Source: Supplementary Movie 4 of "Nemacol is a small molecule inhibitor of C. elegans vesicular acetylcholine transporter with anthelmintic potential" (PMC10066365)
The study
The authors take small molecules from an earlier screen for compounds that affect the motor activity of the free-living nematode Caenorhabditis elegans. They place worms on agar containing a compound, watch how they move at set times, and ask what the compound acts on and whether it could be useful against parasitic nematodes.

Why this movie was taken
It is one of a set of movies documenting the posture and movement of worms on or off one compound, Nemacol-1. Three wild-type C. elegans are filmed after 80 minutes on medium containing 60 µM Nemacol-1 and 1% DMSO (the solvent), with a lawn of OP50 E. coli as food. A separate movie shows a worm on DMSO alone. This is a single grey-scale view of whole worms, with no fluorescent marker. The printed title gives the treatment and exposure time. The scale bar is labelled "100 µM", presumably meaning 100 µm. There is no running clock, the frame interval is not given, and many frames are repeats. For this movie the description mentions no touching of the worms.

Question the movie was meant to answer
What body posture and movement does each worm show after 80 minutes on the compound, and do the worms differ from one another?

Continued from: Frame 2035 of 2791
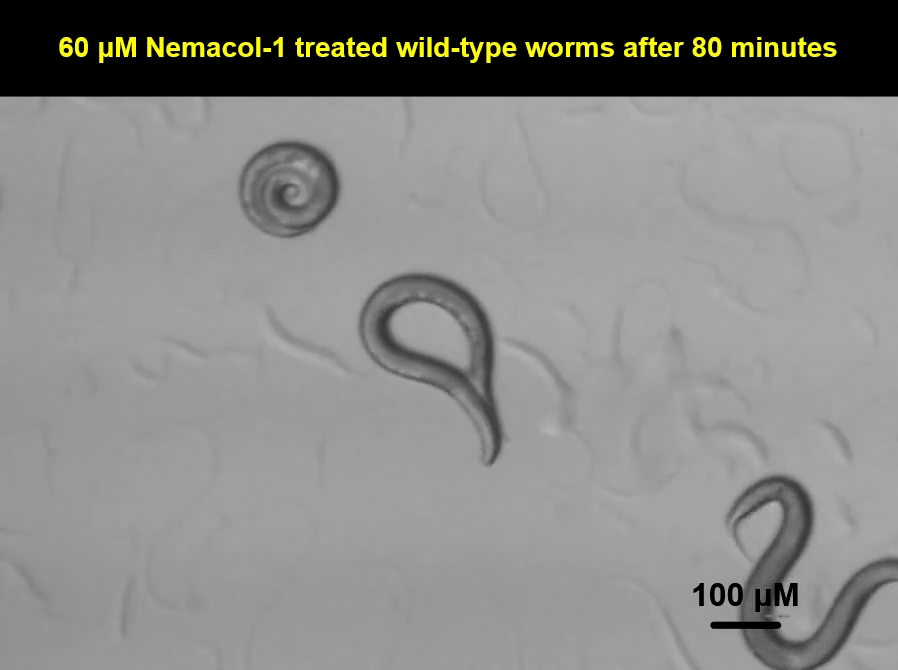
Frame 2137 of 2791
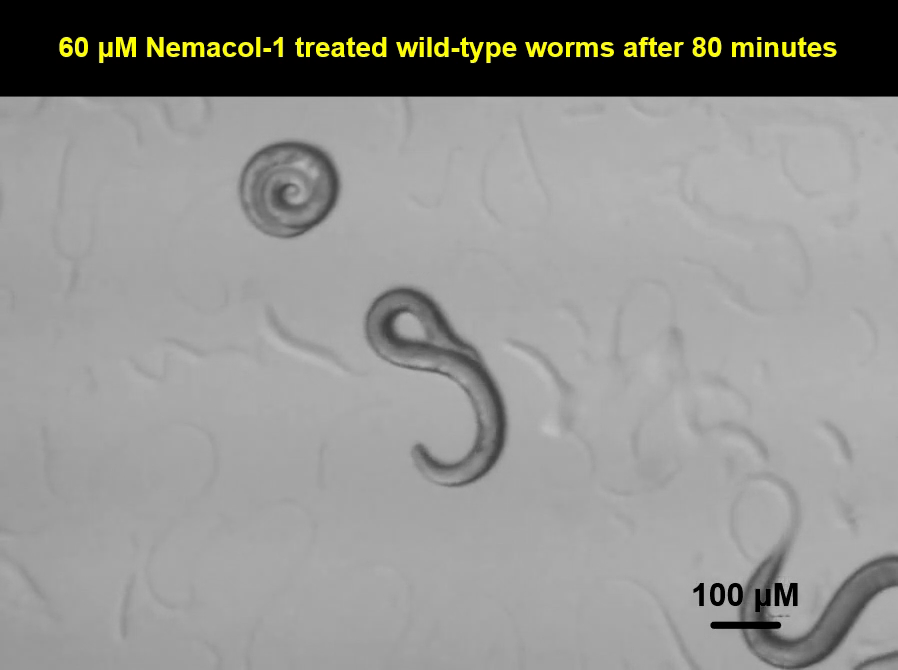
The middle worm's head circuit has completed its switch. Once past the tail, the head keeps advancing and curls progressively toward the side opposite the earlier loop, ending in a wide, still open hook. Because this bend deepens after the head is clear of the tail, active contraction on the new side explains it better than simple deflection by the flank, settling the doubt in my last note. Behind the head, the tail drains through the old loop, which shrinks but stays closed, so the bend wave still drives forward crawling. The tail tip briefly kinks away from the flank, then lies flat again, perhaps from friction or a water film as it slides.

The partly hidden worm pulls its tail out of the last hairpin, leaving a ring-shaped imprint, so its body follows its own track without much slipping. A body segment just entering view might be its returning head, but too little shows to tell.

The coiled worm holds its spiral, with no further attempt to open.

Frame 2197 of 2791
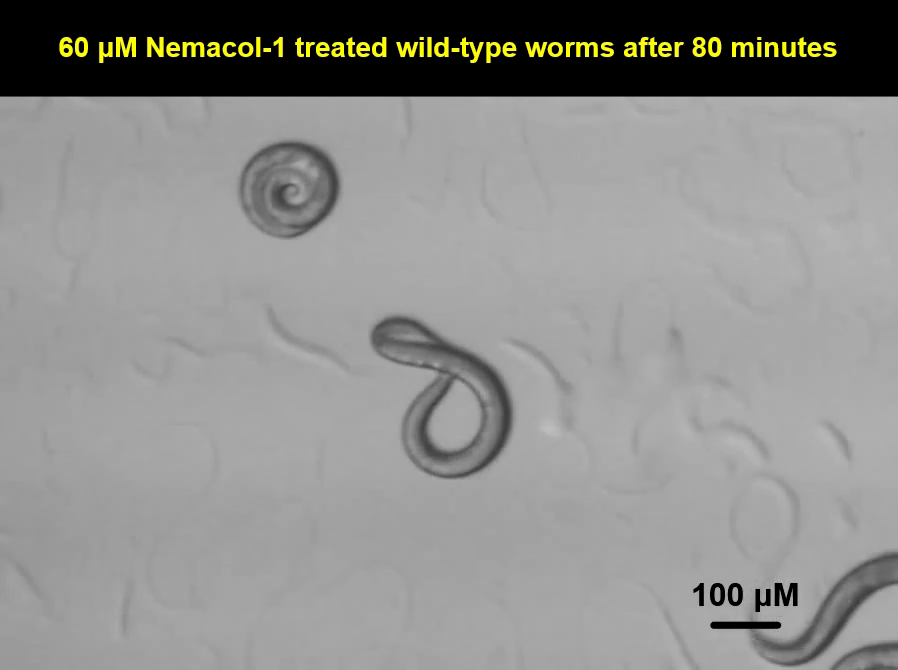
The middle worm's head circuit has again failed to end a bend in time, now on the side opposite the earlier loop. Its head muscles keep contracting as the body feeds forward, so the open hook tightens progressively until the tip meets its own flank at the end, closing a second ring. Both sides can therefore produce closed loops, which strengthens late bend termination over a fixed one-sided bias. Contact has only just occurred, so whether the head will slide along, cross or switch is open.

Behind it, the old loop collapses to a narrow slit as the tail slides along the flank. The bend there also shifts slightly forward, so some slip or sideways pull, perhaps from the water film between the touching flanks, accompanies the crawl.

The partly hidden worm withdraws its tail from the ring-shaped imprint along its own path, so its wave still drives forward crawling. More of the second body segment has entered view, probably its returning front, but no head tip is clear. The coiled worm does not change.

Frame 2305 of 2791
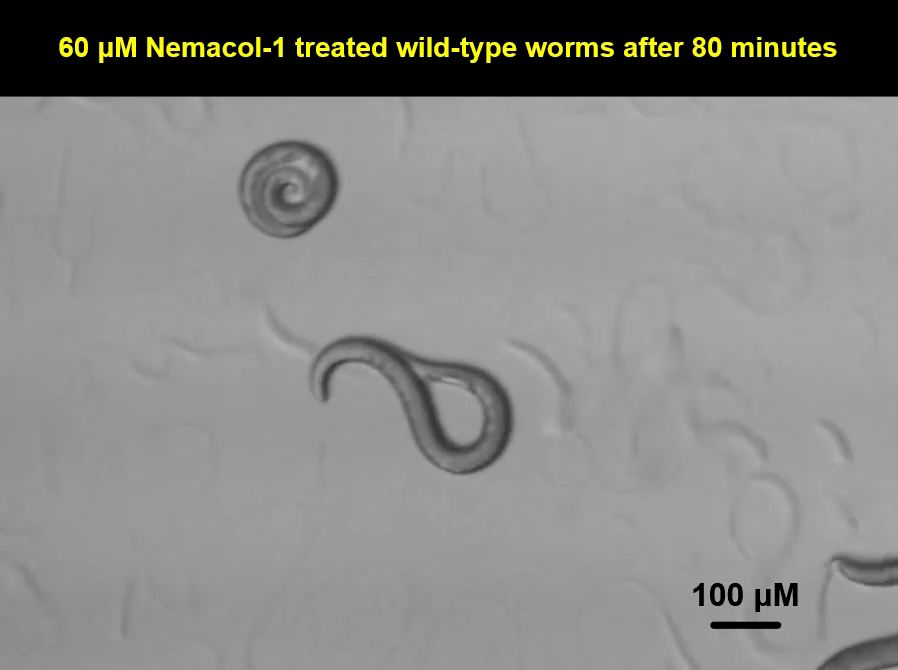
The middle worm's head circuit ends its long bend and switches sides, so contact with the flank again does not trap it. At first the head slides along the flank toward the old loop while the front of the body straightens and the ring widens sideways. That suggests the contracted muscle is relaxing, with some slip rather than pure track-following. The head then emerges past the collapsed loop as the tail drains out of it, and hooks strongly the opposite way. The hook deepens in the open, clear of its flank, so active contraction on the new side, probably driven by the cholinergic head circuit, explains it better than deflection. Both sides can thus be over-driven, yet each bend does end.

Meanwhile, the ring shrinks as the tail, now lying against the flank, follows forward.

The partly hidden worm withdraws its tail along its own path, continuing to crawl forward; its head is not visible. The coiled worm still holds its spiral.

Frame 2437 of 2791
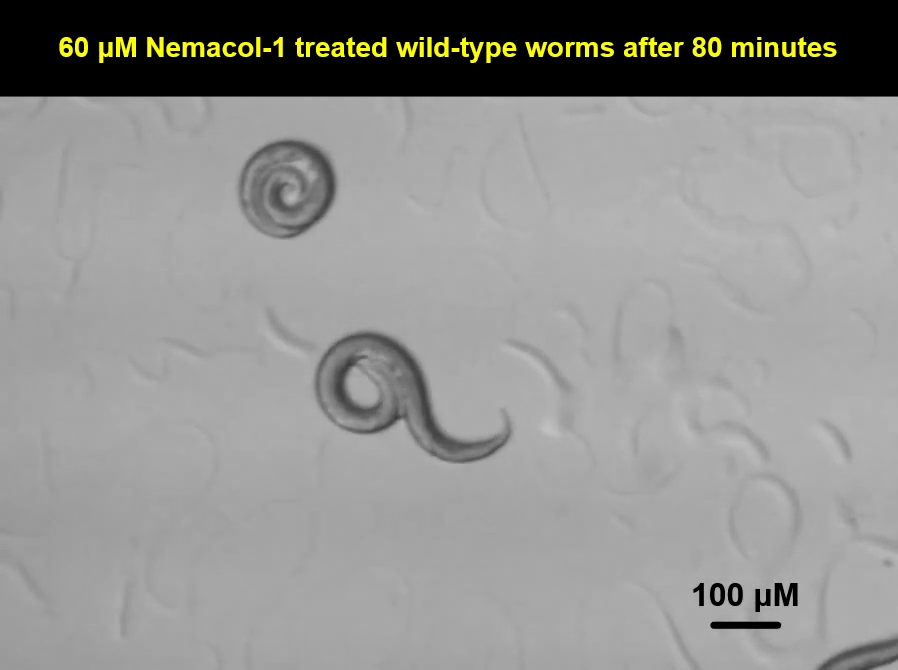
The middle worm's head circuit again ends a bend too late, so the bend that had just switched sides grows into another closed ring. The head curls inward in the open until it meets its own flank, and continued forward crawling pushes it along the inside of that flank, starting a spiral. Because this ring follows one closed on the opposite side, it adds support for late termination on both sides.

The rear still works as a relay: the tail drains out of the old loop, opens it, and follows the opposing bend, which flattens as the body is drawn forward. Advance becomes small after contact, probably from friction with the flank or weakening thrust, though repeated frames make speed uncertain. The head shows no counter-bend yet, so this could still deepen into a full coil.

The partly hidden worm withdraws its tail from view along its own track, consistent with continued forward crawling. The coiled worm holds its spiral.

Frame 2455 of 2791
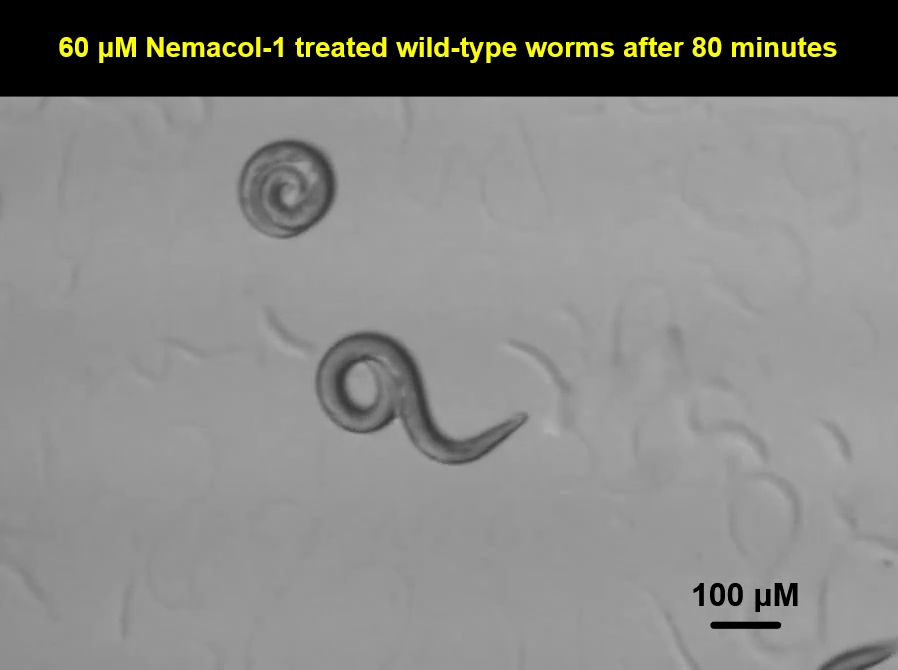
The middle worm appears to stop crawling forward and start backing up, the first likely reversal seen in this animal. Its tail region pushes outward along a straighter line, by roughly a quarter of the scale bar, while the fine tail whip lags, folds back and finally lies against the body. The whip is mostly hypodermis and cuticle, so it would be bent passively by drag on the agar as thicker, muscular tissue drives past it; tail-muscle straightening alone would not so easily fold it backwards. Inside the ring the head seems to draw back slightly along the flank while the ring keeps its outline, as expected if the body slides along its own track.

In untreated worms, AVA interneurons and A-type cholinergic motor neurons drive reversals, often after head touch. Contact with its own flank could be the trigger here, but that is a guess. Reversal may prevent the full spiral I thought possible.

The partly hidden worm's visible segment slips slightly further out of view, and the coiled worm does not change.

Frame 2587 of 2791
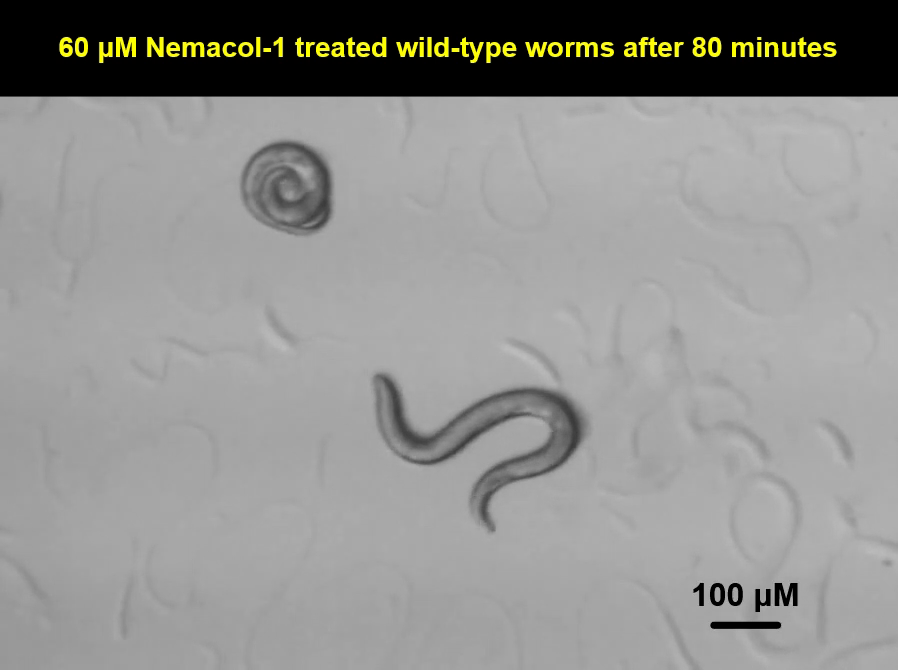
The middle worm's motor circuit sustains the reversal I suspected, and backing up frees the head from its ring. Its tail leads outward, hooks deeply to one side, then bends the other way, while the head slides off the flank, unrolls and is drawn back toward the next bend. That bend stays near the same place on the agar as the body slides backward through it, so it shifts along the body from mid-rear to just behind the head. This tail-to-head wave is what A-type cholinergic motor neurons are known to drive in untreated worms, so the backward circuit still works here. The tail's bends are deep but open, so overlong bending may be worse at the head in forward crawling, though one bout cannot establish that. Movement becomes small at the end, perhaps a pause.

The coiled worm's outer end, probably its tail, pokes out, and a small curved part then stays exposed along the edge of the spiral instead of tucking back in. The coil does not unwind, but its outline is no longer smooth, which fits remaining muscle activity. The partly hidden worm has left view.

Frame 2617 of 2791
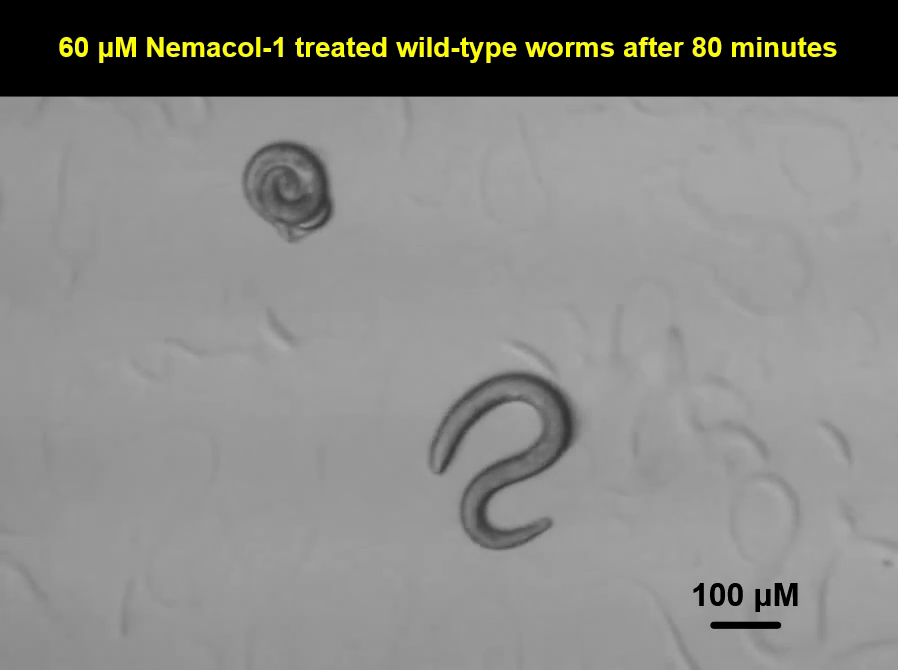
The middle worm probably resumes backing up after its short pause. Its finer end, most likely the tail, leads into a new deep hook, while the blunter end, probably the head, is drawn in by roughly the scale bar's length. The bend behind the head does not simply slide off the tip: the head sweeps sideways, straightens, then curves the opposite way, joining the neighbouring bend in one long arch. Muscle on the other side of the head has therefore probably taken over during backward movement. The arch also widens slightly outward, so some slip accompanies the travel.

Because the two ends look alike here, renewed forward crawling, with the hooked end as the head, remains possible. In untreated worms, a reversal often leads into an omega turn; this arch is still open, so that outcome is unsettled.

The coiled worm pushes a thin, tapered tip progressively out of its spiral, and it stays out. The outer turn may be loosening or actively bending, but the coil holds.

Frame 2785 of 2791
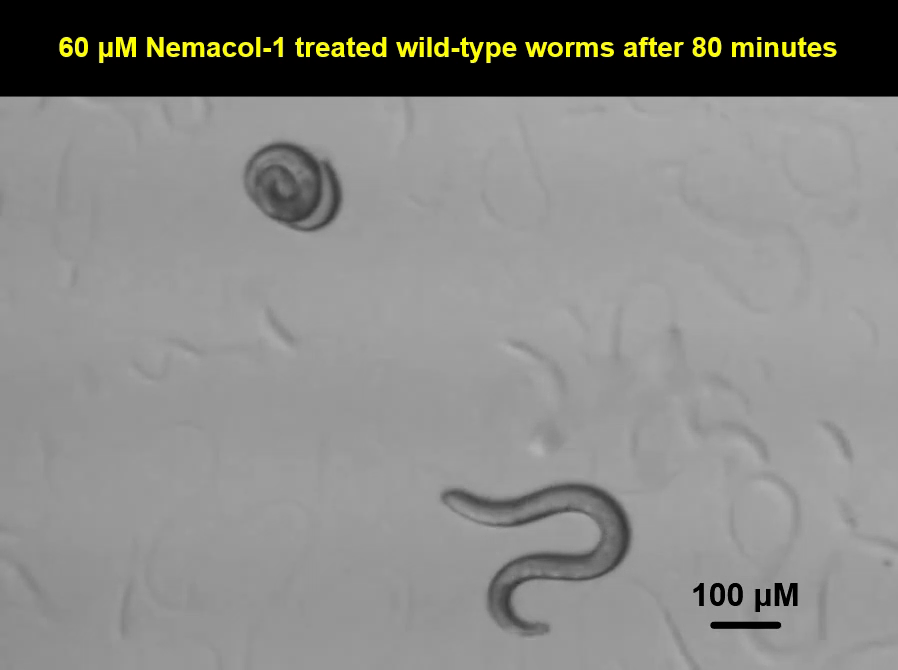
The middle worm's backward circuit now runs a sustained, regular rhythm. The leading end hooks one way, then the other, about equally deeply, while the opposite end is drawn in and the body moves away by over a scale bar's length. Bends pass from the leading end along the body, and no loop closes. That end shows a fine, whip-like tip, supporting tail-first travel, though the ends remain hard to tell apart. The arch I thought might become an omega turn instead comes off the trailing end, probably the head, which twice unfurls outward rather than strictly following its track. Prompt alternation here strengthens the guess that late bend termination lies mainly in forward head control, with A-type motor output less affected.

The coiled worm pushes its thin tip farther out, holds it, then withdraws it. On the other side of the spiral, a curved part of the body bulges progressively outward as the wound disc shrinks, and at the end it finishes in a free tip lying alongside the coil. The body is therefore starting to leave the spiral, probably by active bending, but whether this tip is the head or the tail is unclear, and the movie ends too soon to show uncoiling.

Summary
Cholinergic motor neurons contract dorsal or ventral body-wall muscle while GABAergic neurons relax the opposite side, so alternating bends travel along the body and push the worm through its lawn. After 80 minutes on Nemacol-1 this rhythm persists but is distorted. Frame numbers stand in for time, because the movie has no clock.

The middle worm crawls forward with bends that often end late. Its head repeatedly meets its own flank, closing ten loops, including figures of eight, between about frames 216 and 2371 and a partial spiral (1291), yet it always escapes. Seven loops close on one side and three on the other. From about 2440 it probably backs up, with deep, open, regular bends to the end.

The partly hidden worm crawls with deep bends, sometimes closing a ring (181, 1885), and leaves view by 2587.

The coiled worm stays spiralled for most of the movie. From about 1306 its head leads the coil open, then winds head first into a new spiral of opposite curvature, with the tail drawn in by 1671. It pushes its tail out briefly (1946 to 2006) and starts to loosen from about 2511, ending with a free tip beside the coil.

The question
The movie answers this partly. All three worms bend excessively, and none is fully paralysed. One is tightly coiled and travels little (frames 1, 955, 1885, 2305). The middle worm moves across the field through loops (955, 2305), later with open bends (2785). The third crawls with deep hairpins and occasional rings (181, 955, 1885). They therefore differ in degree, from a sustained coil to mobile looping, and the states overlap: the middle worm partly spirals at 1291, and the coiled worm re-forms its coil head first. A companion movie at 45 minutes shows a single worm passing between deep-bend crawling and coils.

In the separate solvent movie, one worm crawls with shallow bends and closes no loop before its head is touched; after the touch it backs up and makes a deep turn. That supports a drug effect on posture but is a single animal. Three treated worms, unknown timing and one worm often out of view rule out speeds or frequencies, and the molecular target cannot be identified here.

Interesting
The coiled worm re-formed its spiral with opposite head-to-tail curvature (1306 to 1671). Midway, its body held both bends at once, so rolling over is not needed to explain this. Muscle on both sides can sustain a coil, so the fault may be in switching rather than in one side. I am fairly confident. Imaging calcium in dorsal and ventral muscle, with the vulva as a landmark, would test it.

In the middle worm, every forward head bend to one side from about frame 160 closed a loop, but only three of seven to the other did. Late switching thus seems to come with a partial bias. In other work, cholinergic SMD neurons and GABAergic RME neurons regulate each other, and losing RME enlarges head bends (PMC4854516); weakened cholinergic drive there is one guess. Confidence is low, because this is one animal. Scoring loop side against the vulva in many worms, with RME calcium imaging, would test it.

The same worm alternated more promptly when probably moving backward (2587 to 2785). Forward head control may be more affected than A-type motor output. Confidence is low: this is essentially one bout, and the ends look alike. Marking the head, evoking reversals through AVA and comparing curvature with DMSO controls would test it.

The likely reversal began while the head was pressed inside its own flank (2437 to 2455). Self-touch might help worms escape coils, but nine earlier contacts ended without a clear reversal. Comparing reversal rates after self-contact in treated wild-type and touch-defective mutants would test it.

